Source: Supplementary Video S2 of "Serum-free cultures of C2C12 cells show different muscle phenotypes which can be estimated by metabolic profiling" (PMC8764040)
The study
The authors grow the mouse myoblast line C2C12 in plain DMEM, DMEM with serum, DMEM with the serum substitute B27, or the chemically defined medium AIM-V, and compare growth, differentiation into myotubes (multinucleated muscle cells formed by fusion), and metabolites.

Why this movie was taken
It is one of three recordings (AIM-V, B27, serum) used to assess contraction of the cultures at day 7; this one is the B27 culture. Cells were seeded on ECL-matrix-coated plastic, kept 2 days in DMEM + 2% B27, then 5 days in DMEM + 1% B27. Single panel, phase contrast, 10x objective, no stain or fluorescent marker, so colour tints carry no information. It was recorded from the screen with Bandicam software (the text at the top is its watermark), and many frames are duplicates. Frame interval, real duration and scale are not stated.

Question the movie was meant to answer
Do the cells in this culture move or contract, and if so where in the field, how strongly and how often?

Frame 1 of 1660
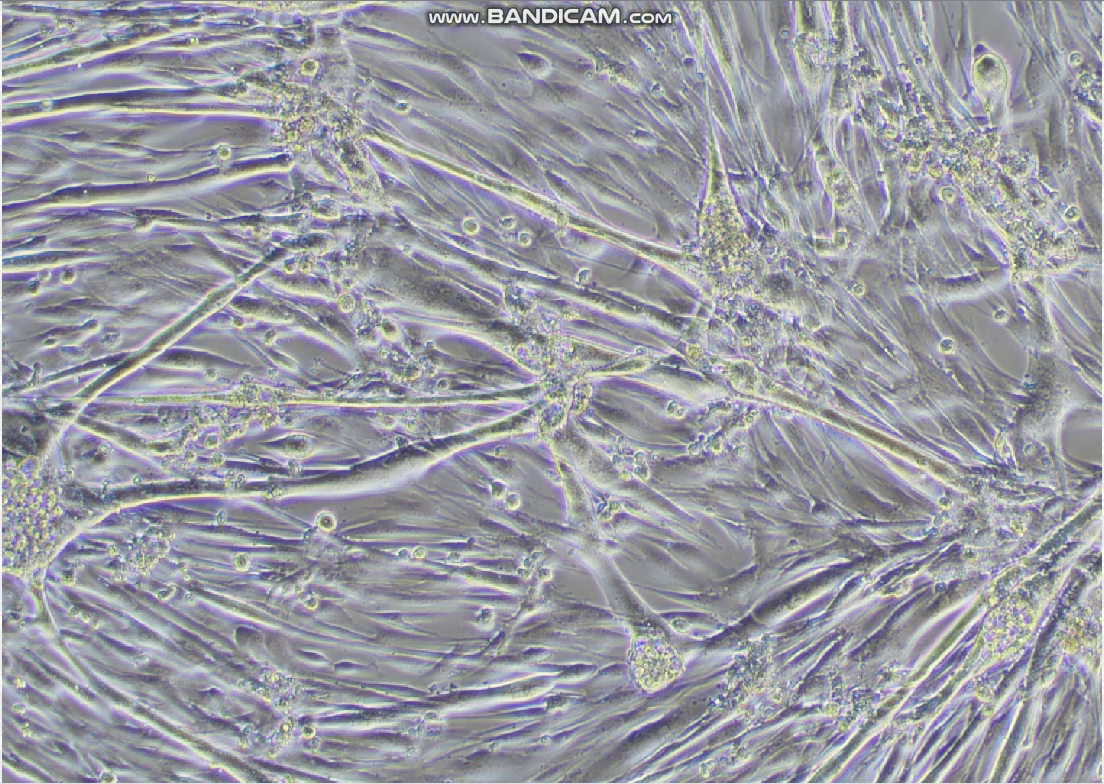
C2C12 myoblasts leave the cell cycle when mitogens fall, align and fuse into myotubes, syncytia that in other work assemble sarcomeres and can twitch, spontaneously or when stimulated, as calcium released from the sarcoplasmic reticulum lets myosin pull on actin. After seven days in B27 this culture has reached a mixed, differentiated state: long, thick, smooth-edged cells, most likely myotubes, run across a dense carpet of thin, locally parallel cells that are probably unfused myoblasts or slender young myotubes. Phase contrast shows neither nuclei nor striations clearly enough here to prove fusion or sarcomere assembly.

Several thick cells converge on granular clumps of rounded material, giving a network of cables and nodes; one ends in a compact, bright granular knob. The clumps probably mix dying or detached cells with the retracted ends of myotubes, which would fit tension pulling cells off the matrix, although death in lean medium could also produce them. The straight cables suggest they are under tension, and their nodes may act as shared anchors, so one shortening myotube could drag its neighbours and passive debris. The recording now tests whether any of these cells contract, where and how often; a single frame shows the architecture, not activity.

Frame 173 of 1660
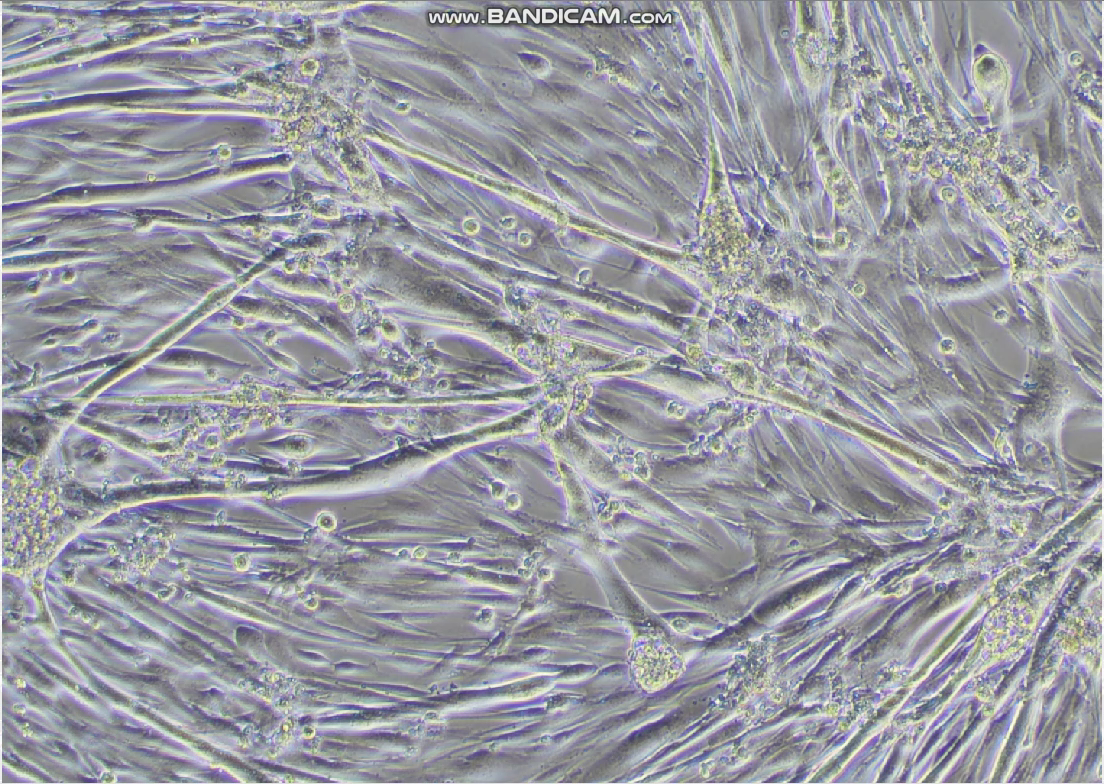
The culture is already contracting: the short strand beside the central granular node is pulled twice over this interval, near frames 85 and 136. Each time the strand and the node's bead-like edge jump together toward the neighbouring granular mass, by nearly a tenth of the strand's length, while the mass moves about half as far the other way. The jump is complete within about three frames and mostly undone three frames later. Between the two pulls, and at the end, everything is back in place.

So fast a pull with full recoil suits a twitch, in which a brief calcium release lets myosin pull on actin, and is too abrupt and too reversible for crawling or detachment. The two ends converge while the strand travels almost unchanged in length, so the shortening element probably lies between the strand's far tip and the mass, and the strand is dragged. The straight cable on the node's other side carries its clinging debris toward the node, so force passes through attached cells. The knob-ended cell and the loose round cells stay still, which excludes drift of the field. No pacing is reported, so the trigger is probably spontaneous depolarisation; C2C12 myotubes are reported to contract robustly on their own only rarely in conventional culture (PMC4650824).

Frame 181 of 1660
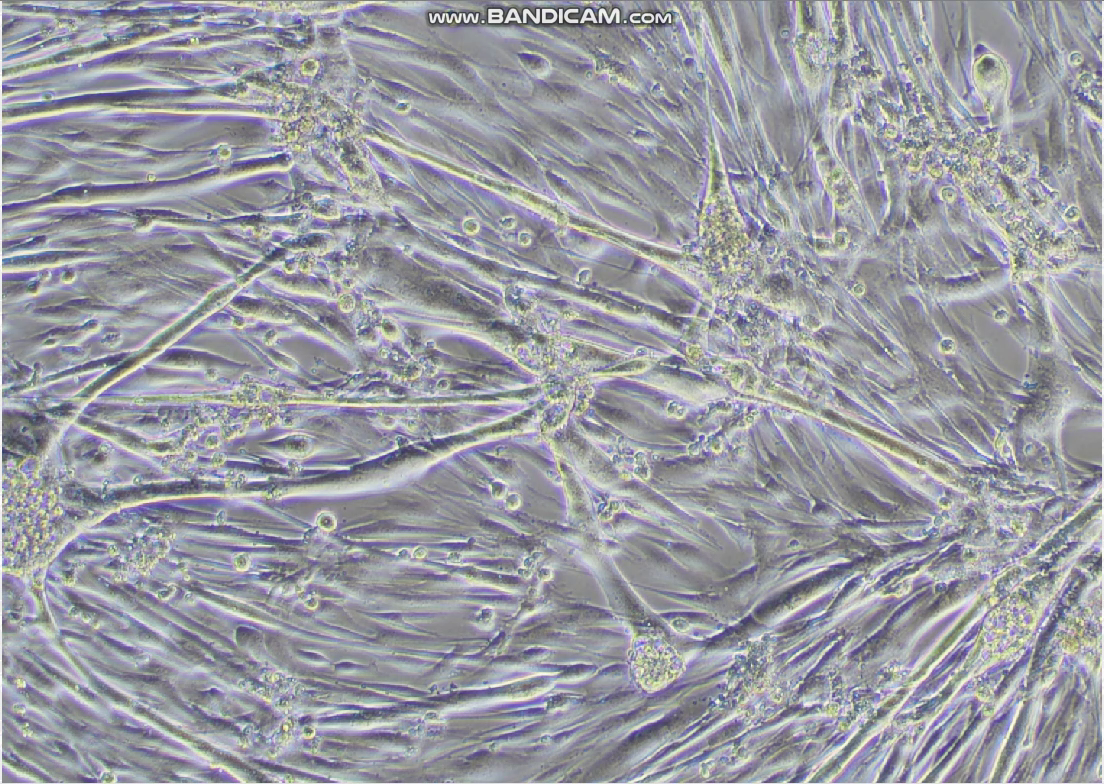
The active site beside the central node twitches again, and this brief interval catches most of the event. The node's edge and the short strand begin to move toward the neighbouring granular mass near frame 175, reach their full shift at about 178 and are almost back by 181. The mass again moves the opposite way, toward the node, by about half as much.

The pull takes a few frames to build and is largely released in the next few, as expected when calcium rises, myosin engages, and reuptake into the sarcoplasmic reticulum then lets stretched tethers restore the cell's length. It is a little weaker than the two twitches before it but has the same place, direction and form, so one myotube or one small group is probably firing repeatedly. The thick cable beyond the mass slides slightly toward the junction and debris on the straight cable slides toward the node, both in keeping with passive loading. The loose round cells and the knob-ended cell do not move. The frame interval is unknown, so the twitch cannot be given a duration in seconds.

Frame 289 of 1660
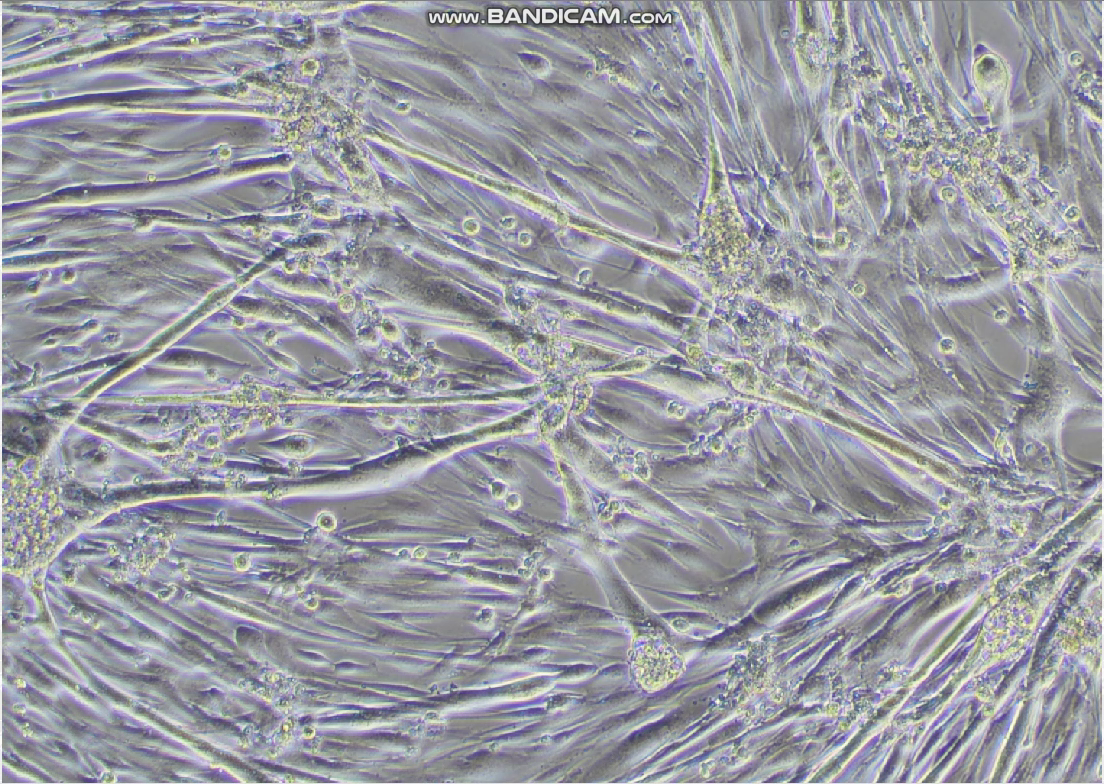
The active site rests through this interval, after the last trace of recoil from the previous twitch dies away. The strand, the node's edge and the neighbouring granular mass settle to the outline they held between earlier twitches and then stay there. The thick curved cell, the thin straight cable and the branch toward the knob-ended cell also keep their length and course, and the rounded cells stay in place.

This pause is much longer than the gaps between the preceding twitches, so the site does not fire at a fixed beat. The tissue returns to the same rest position, so the contractions leave no lasting shortening, slackening or detachment from the matrix. A pause in a myotube that has just shown it can contract points to a missing trigger more than to missing sarcomeres: its membrane is probably sitting below threshold, with calcium held in the sarcoplasmic reticulum. The still neighbours are different, since they may lack the trigger, mature sarcomeres or both, and phase contrast cannot tell which.

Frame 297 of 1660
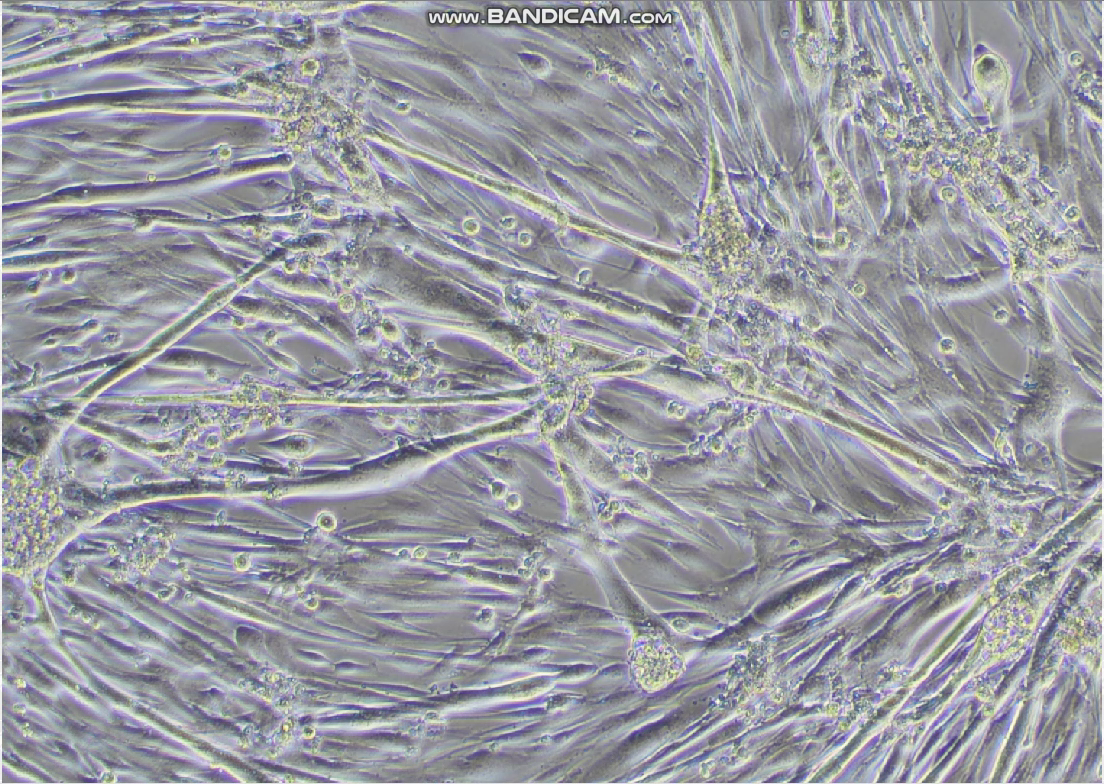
The active site beside the central granular node twitches after its long pause. Just after the interval starts, near frame 292, the short strand and the bead-like edge of the node jump toward the neighbouring granular mass, by nearly a tenth of the strand's length, and the mass shifts toward them. By 295 the displacement has more than halved, and by 298 it is almost gone. The strand keeps nearly its own length as it moves, so it is probably carried along by a shortening element between its far tip and the mass.

The fast shift with full recoil repeats the earlier twitches in size and direction, and fits a short calcium release followed by reuptake and elastic return. The cells tied to the junction yield a little: the thick cable beyond the mass, and the thick cell that enters the tapered clump above, shift by about a seventh as much as the strand. The knob-ended cell and loose round cells stay put, so drift of the whole field is excluded.

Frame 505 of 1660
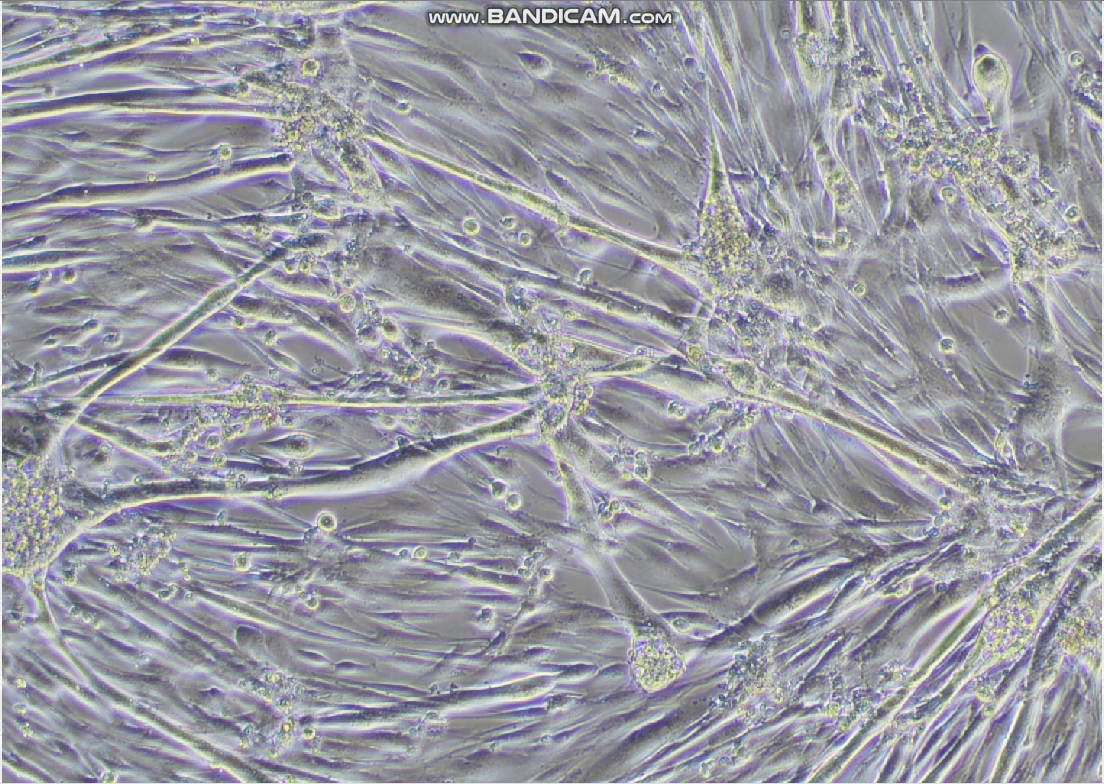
The active site twitches once more early in this interval, near frame 334, then rests for the remainder. The short strand, the node's edge and the neighbouring granular mass converge as before, stay partly displaced at 337 and are almost back by 340. From there to the end they hold the resting outline. The two thick cells entering the node keep their course, and the loose round cells beside them hold their positions.

This twitch follows the previous one closely and is then followed by a long silence, so the site seems to fire in short groups separated by pauses. In other cultured skeletal myotubes, recordings show spontaneous action potentials arriving in bursts (PMC5095645), which would give such a pattern; that this is the cause here is a guess, because nothing in phase contrast reports voltage or calcium. Full recovery of the outline means that neither the twitch nor the tension between twitches is tearing the cells from the matrix.

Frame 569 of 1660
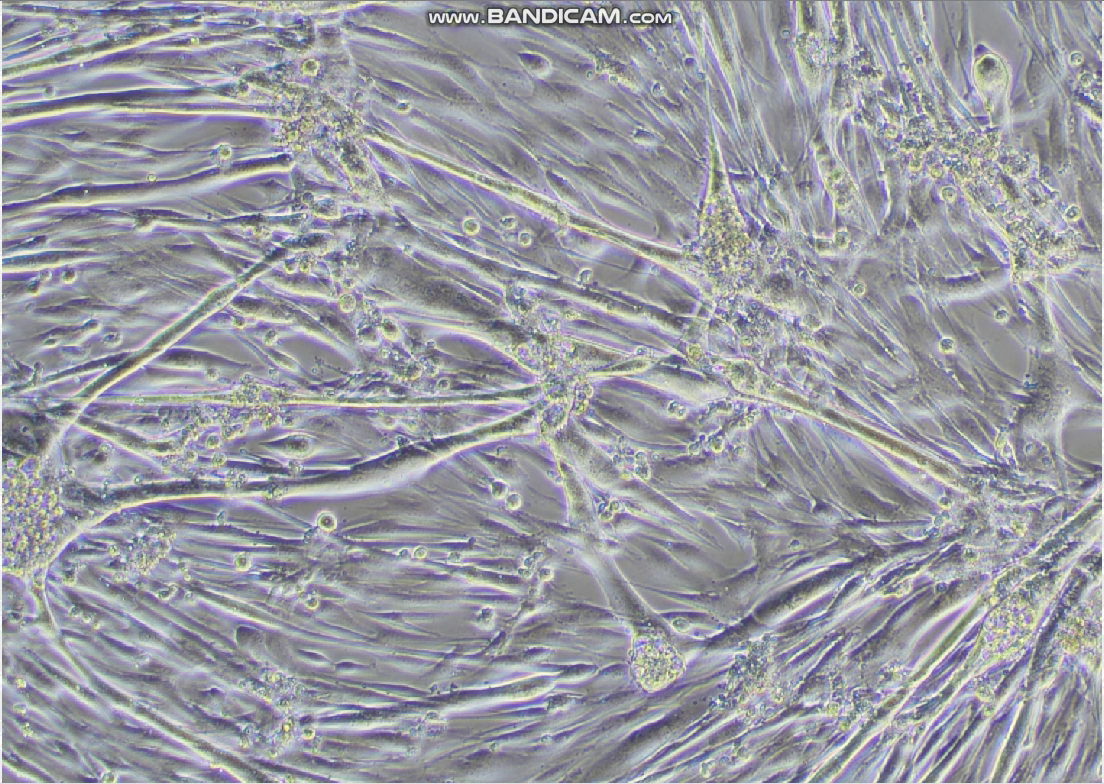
The active site at the central node ends its long rest with a single twitch near frame 511. The short strand and the node's edge jump toward the neighbouring granular mass, the mass moves toward them, and all are almost back within about six frames, then stay quiet to the end. Size and direction match the earlier twitches.

The quiet parts of the network show how far the force travels. The straight cable leading away from the node carries its clinging debris a short way toward the node and back, so the pull reaches cells well beyond the junction. The thick dark oblique cell that crosses this cable, and the curved cell ending at the large granular clump, hold their places beyond a slight give at the node end, so they neither contract nor carry much of the load. Between twitches the network probably carries a steady resting tension, set by non-muscle actomyosin and matrix adhesions, that needs no calcium-triggered contraction.

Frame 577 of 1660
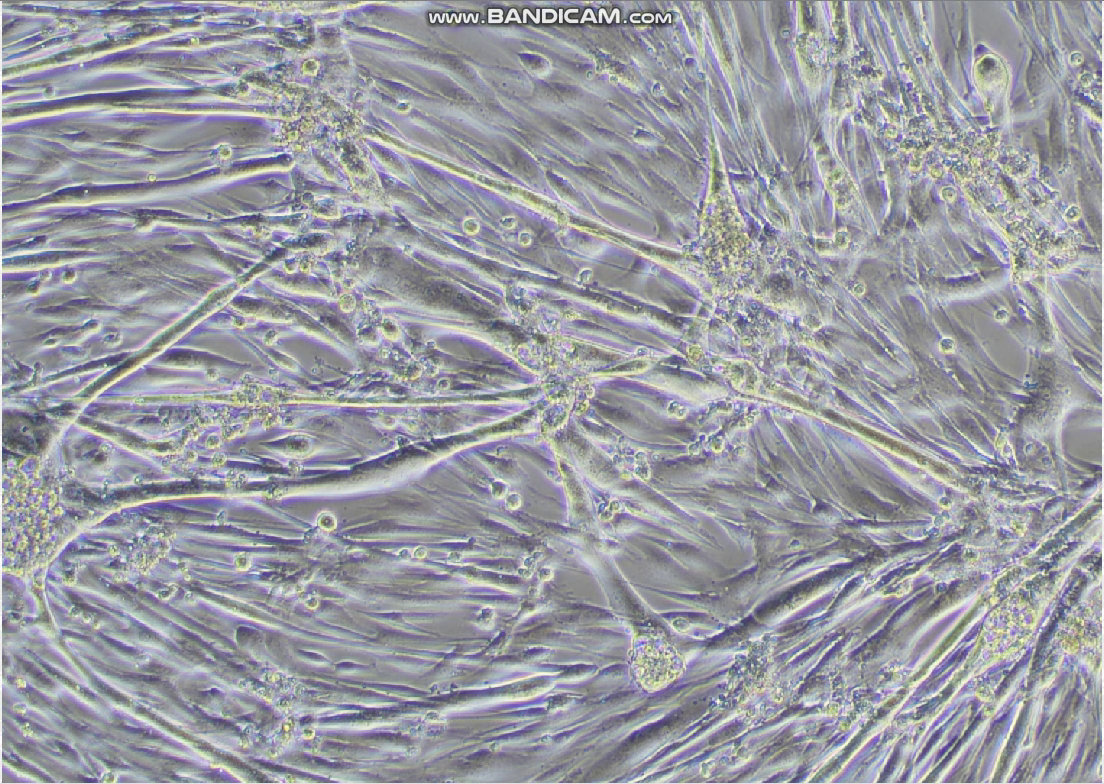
The active site beside the central granular node twitches again, in the same place and the same manner as before. Just after the start of this interval, near frame 571, the strand and the adjoining edge of the node shift toward the neighbouring granular mass, and the mass moves a shorter way toward them. The displacement is still large at 574 and has almost gone by 577. The large granular clump at the curved cell's far end, the knob-ended cell and the loose round cells hold still, so the pull is local.

The peak is slightly lower and the release slightly later than in the strongest twitches, though samples a few frames apart could produce that difference. Rapid pull and full recoil suggest a brief calcium transient driving myosin, followed by calcium reuptake and elastic return, probably after spontaneous depolarisation of one myotube or a small linked group. The strand travels with little change in length, so the shortening cell probably lies beyond its far tip. The intervals between twitches so far vary several-fold, so the firing is repeated but not rhythmic.

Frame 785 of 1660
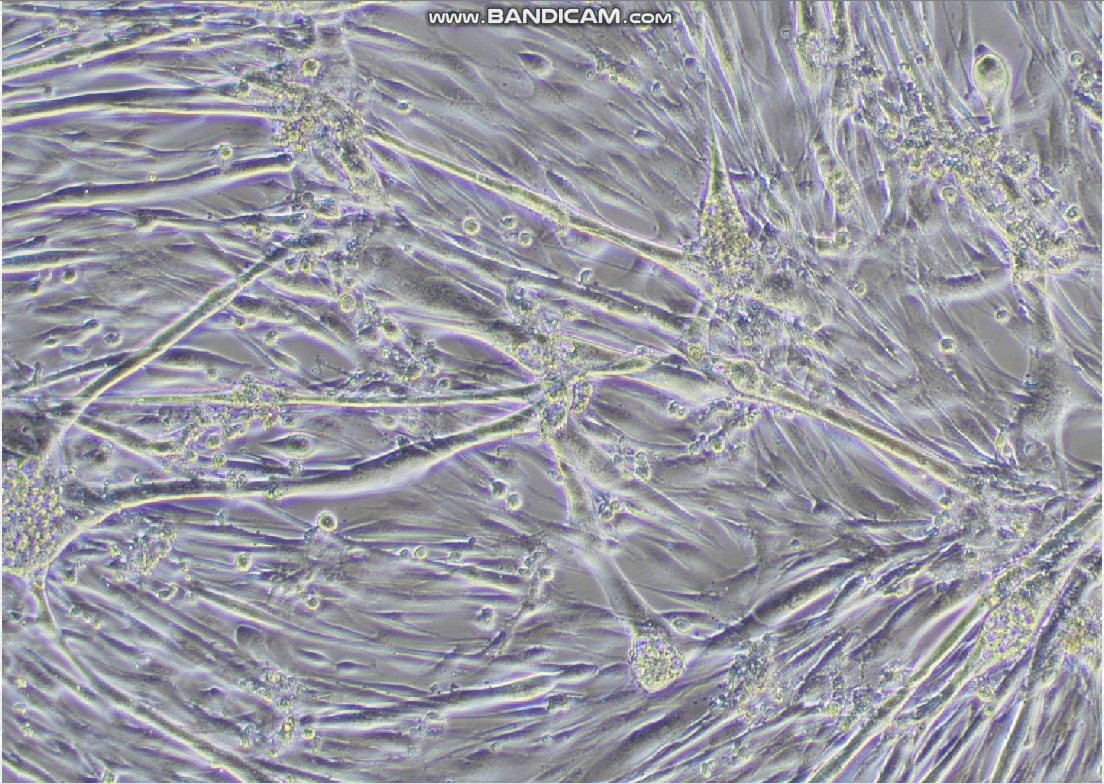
The culture changes from local twitching to contractions that involve much of the network. The junction first makes one more local twitch near frame 640. Then, near 682, 715 and 745, the central node and its strand are pulled the opposite way, back along the thick cells and away from the granular mass, by about as much as in a local twitch. In the same few frames the large granular clump at the curved cell's far end, the tapered clump above the strand and the thick cells at the field edge near the upper clump also shift. Each recovers within roughly ten frames, and all are at rest by the end.

The reversed direction means that a different set of myotubes is shortening, on the far side of the node from the usual active site, whose granular mass now hardly moves along the strand. Separate places start together within the three-frame sampling, so they probably share excitation, through fused branches or electrical coupling; cultured rat myotubes show near-synchronous firing attributed to one or the other (PMC5095645). Mechanical pulling through the cables could explain part of the spread. The knob-ended cell shifts only barely, and the loose round cells and the crowded cells on the opposite side of the field do not move.

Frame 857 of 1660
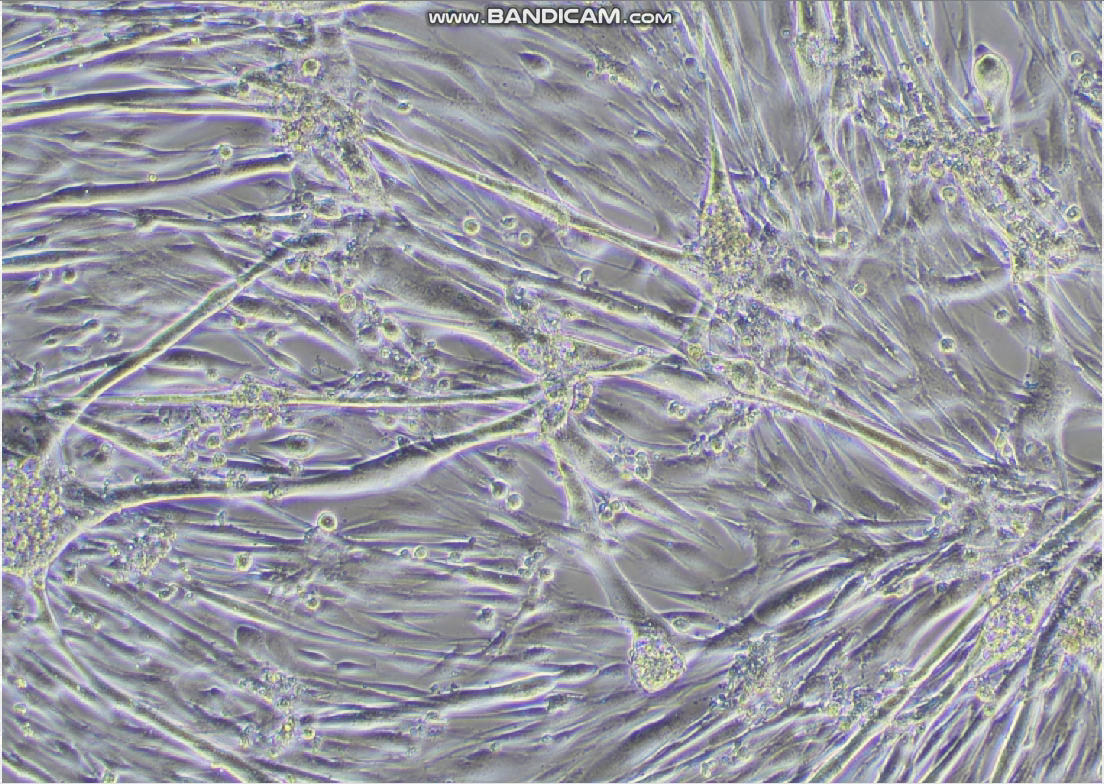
The probable myotubes rest throughout this interval, and neither the short strand nor the central granular node makes any displacement. The strand, the node's edge and the granular mass keep the outline they had before the large contractions, so three network-wide pulls have left no lasting change in length or attachment.

On the far side of the network, the thick oblique cell, the straight cable beneath it and the debris clinging to that cable also hold their places, and so do the large granular clump and the field-edge cells that took part in the recent contractions. The local site and the wider group are therefore silent together. Their myotubes have probably repolarised, with calcium held in the sarcoplasmic reticulum; whether the pause reflects a refractory or depleted state after a burst, or simply the absence of a trigger, cannot be told from phase contrast.

